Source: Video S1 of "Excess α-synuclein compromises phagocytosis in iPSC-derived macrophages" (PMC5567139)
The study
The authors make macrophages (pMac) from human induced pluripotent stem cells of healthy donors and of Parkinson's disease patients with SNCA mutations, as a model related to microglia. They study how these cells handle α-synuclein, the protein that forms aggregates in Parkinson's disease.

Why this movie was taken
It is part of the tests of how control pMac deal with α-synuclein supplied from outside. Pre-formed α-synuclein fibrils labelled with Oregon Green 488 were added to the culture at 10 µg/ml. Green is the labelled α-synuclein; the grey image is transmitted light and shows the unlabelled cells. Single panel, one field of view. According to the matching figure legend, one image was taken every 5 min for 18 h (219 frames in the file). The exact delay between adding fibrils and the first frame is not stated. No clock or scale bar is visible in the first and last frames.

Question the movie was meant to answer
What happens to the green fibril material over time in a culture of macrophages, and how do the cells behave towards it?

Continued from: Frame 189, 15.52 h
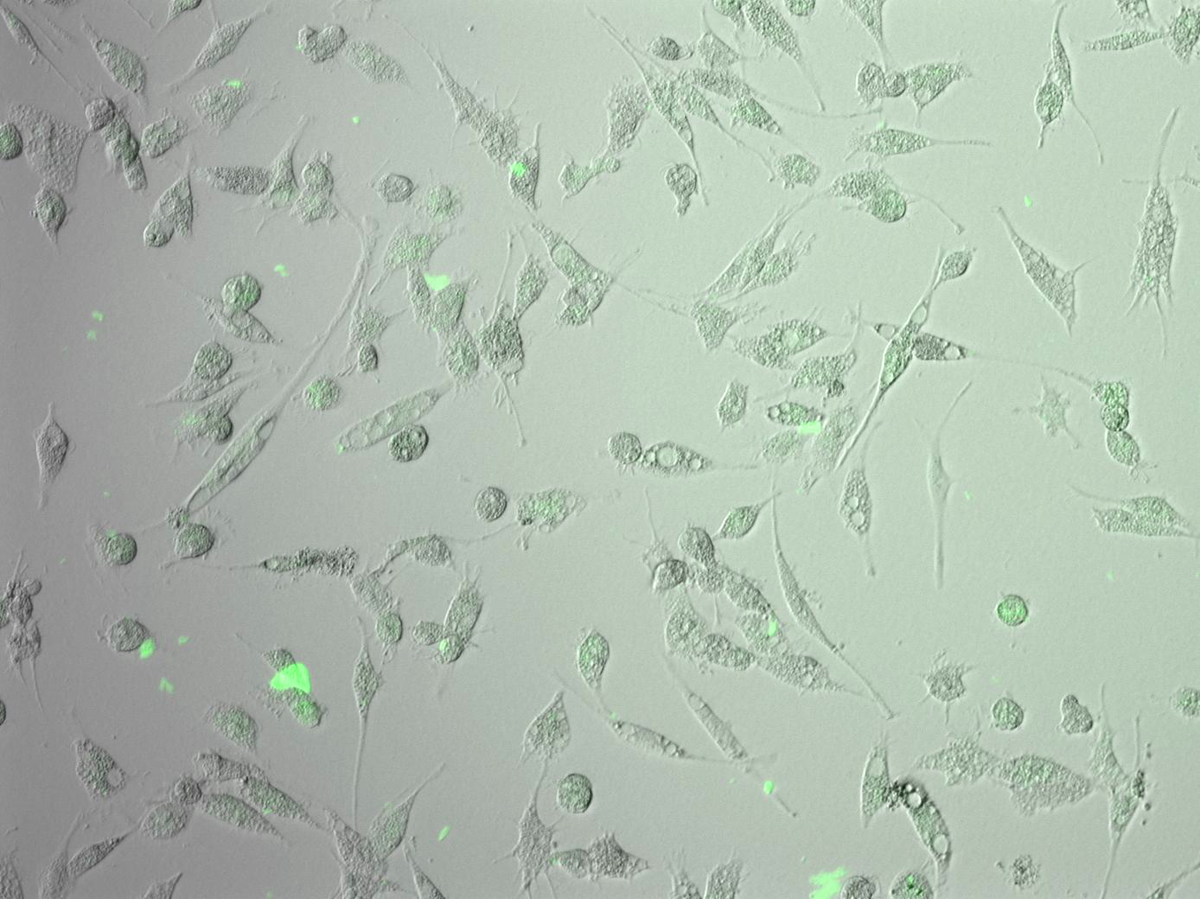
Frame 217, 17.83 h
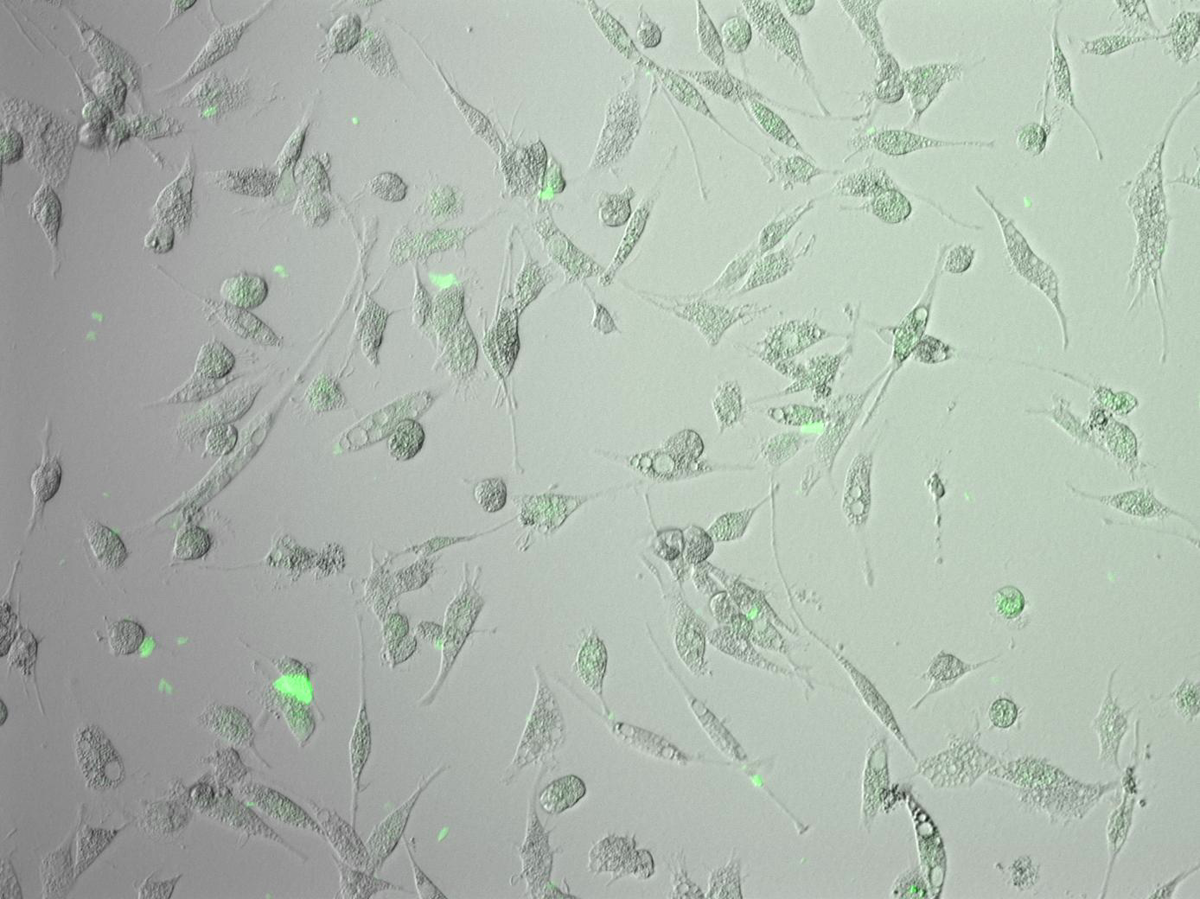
By the end of the movie, the macrophages are still moving and sharing α-synuclein aggregates rather than visibly eliminating them. The clump that overlay a cell body at 15.52 h is met by a second, signal-bearing cell at about 16.27 h, returns to the first cell's tip by 17.42 h, and lies against the second cell at 17.83 h. It was therefore probably stuck to the surface, and my suggestion that its position on the body could lead to uptake is weakened. Adhesion and traction by both cells could hand it over, though overlap leaves the holder uncertain.

The large free aggregate at the lower edge is probably dragged away by the macrophage that had reached it. It holds its place until 15.61 h while the cell slides along it and out of view; five minutes later it has shifted abruptly out of the field in the same direction, with parts still showing at the edge until 15.85 h. This is far too fast for digestion, and passive drift would not explain why it waited for contact. The largest aggregate stays exposed between cell bodies, and untouched clumps stay put.

A thin spindle cell carrying no obvious clump collapses between 15.94 and 16.68 h into a small body with a beaded process, probably dying.

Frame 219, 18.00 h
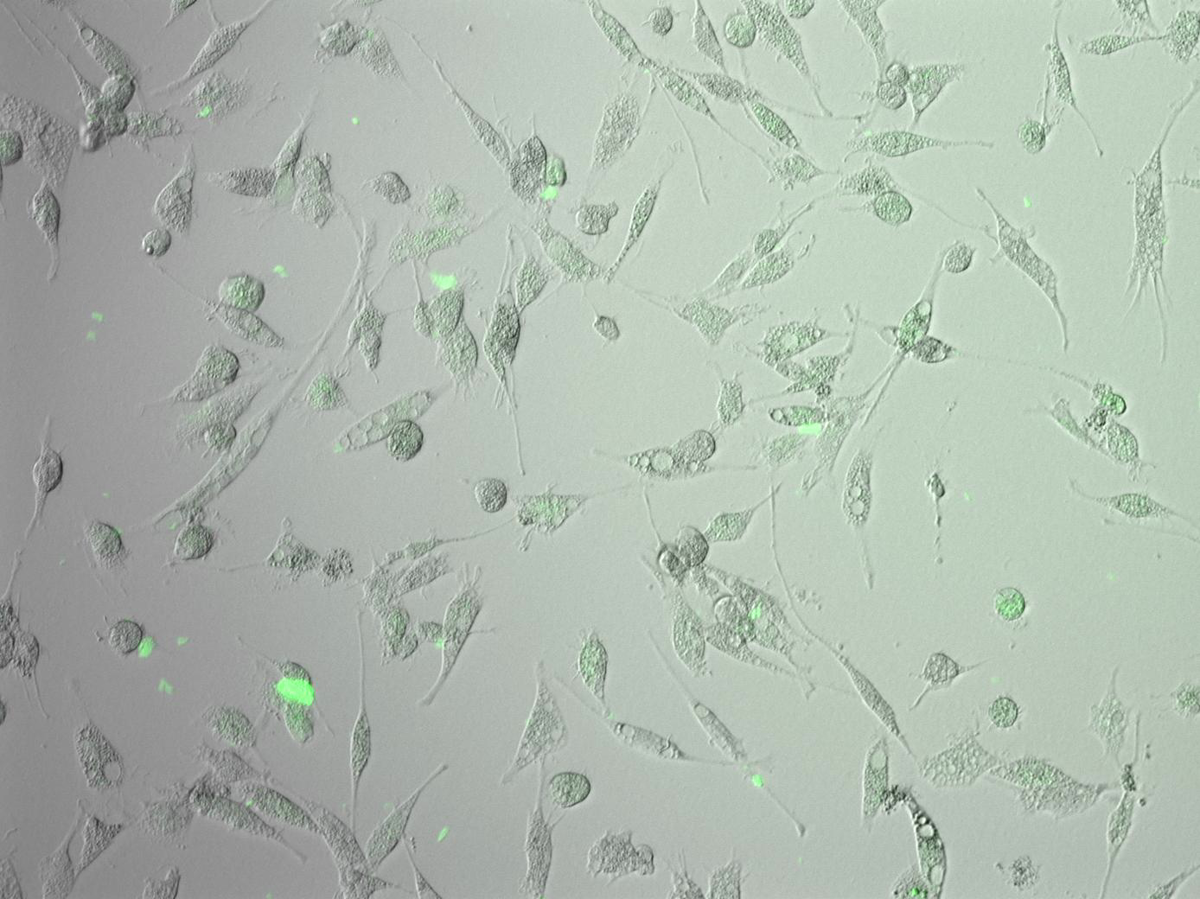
Ten minutes bring no new capture or loss of α-synuclein, so the macrophages end the recording still holding their large aggregates. The biggest clump keeps almost the same area and length between its two cells and only shifts by a small fraction of its length along with them, while untouched clumps do not move. This fits continued gentle traction by the cells, although slight rotation could contribute. The shared clump stays against the signal-bearing cell.

The cells remain active on a scale of minutes: one round cell shifts and its side protrusion enlarges, while a small cell loses its fine projections and rounds up, through retraction or early stress.

The dark round cell beside the vacuolated spindle cell has stayed intact since the start, so it is probably a living rounded macrophage. Overall, the movie supports contact-dependent capture and a rise in cell-associated α-synuclein, but proves neither complete engulfment of large clumps nor degradation.

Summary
Human iPSC-derived macrophages explore by extending and retracting protrusions, and gather material they touch, probably through adhesion and actin-driven traction. α-Synuclein was first mostly in a few clumps, with more settling until about 2.2 h. Granular signal rose in many cells that touched no visible clump, with distinct puncta from 2.8 h, probably through endocytosis of small fibrils; it levelled off at about 8 h. Larger aggregates moved mainly with cells: one free clump was reached at 10.49 h, carried back and contacted by a second cell from about 12.9 h, and another, stationary since the start, was drawn along a spindle cell's process from 14.6 h. The largest was drawn between two cells after 10.49 h but remained exposed at 18 h. A large free aggregate at the lower edge stayed still until a macrophage reached it at about 15.5 h, then left the field with that cell within minutes, probably dragged. Clumps that no cell touched mostly stayed put. Meanwhile some cells died, and neighbours appeared to engulf several bodies between 2 and 9 h.

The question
The movie answers this partly. Macrophages bind, reshape and transport large α-synuclein aggregates after contact, while cell-associated signal increases in many cells and then plateaus. Comparing 0.00, 3.96 and 8.59 h shows the accumulation; 10.90 and 15.52 h show the retrieval of the spindle cell's clump, and several cell-free clumps keep their positions as controls. Puncta within cell outlines make uptake likely, but a projection cannot separate internal from surface material or exclude rising autofluorescence. Directed attraction is unproven, because chance crawling could produce the contacts. The movie does not show complete engulfment of large clumps or degradation: bright material persists, and several clumps that no cell touched also dimmed, by roughly a third to a half. Fading inside cells, and the plateau itself, may therefore partly reflect bleaching or weaker excitation.

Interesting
Macrophages appear to share clumps: two contact one from 16.27 to 17.83 h, and two or three meet at another from about 12.9 h. Surface aggregates might pass between cells. In other work, microglia pass internal α-synuclein to neighbours through actin-based connections, which helps degrade it (PMC8527836); these clumps may be only surface-bound. Confidence is low to moderate because the cells overlap; label each cell's membrane, image in 3D and quench surface fluorescence.

Signal differs strongly among macrophages at 18 h, including isolated round cells with bright signal and no visible clump. This could reflect differences in uptake, lysosomal pH or autofluorescence. I am confident of the variation, not its cause; include fibril-free controls, pH-insensitive fibrils and lysosomal and viability markers.

Macrophages seem to clear dead neighbours while carrying α-synuclein: one vacuolated spindle cell gained dark granules by 4.71 h while holding labelled puncta. The two cargoes may compete for phagocytic or lysosomal capacity, and dying cells may pass fibrils on. Efferocytosis is moderately likely, competition speculative; feed labelled apoptotic cells with and without fibrils and measure uptake and clearance of each.

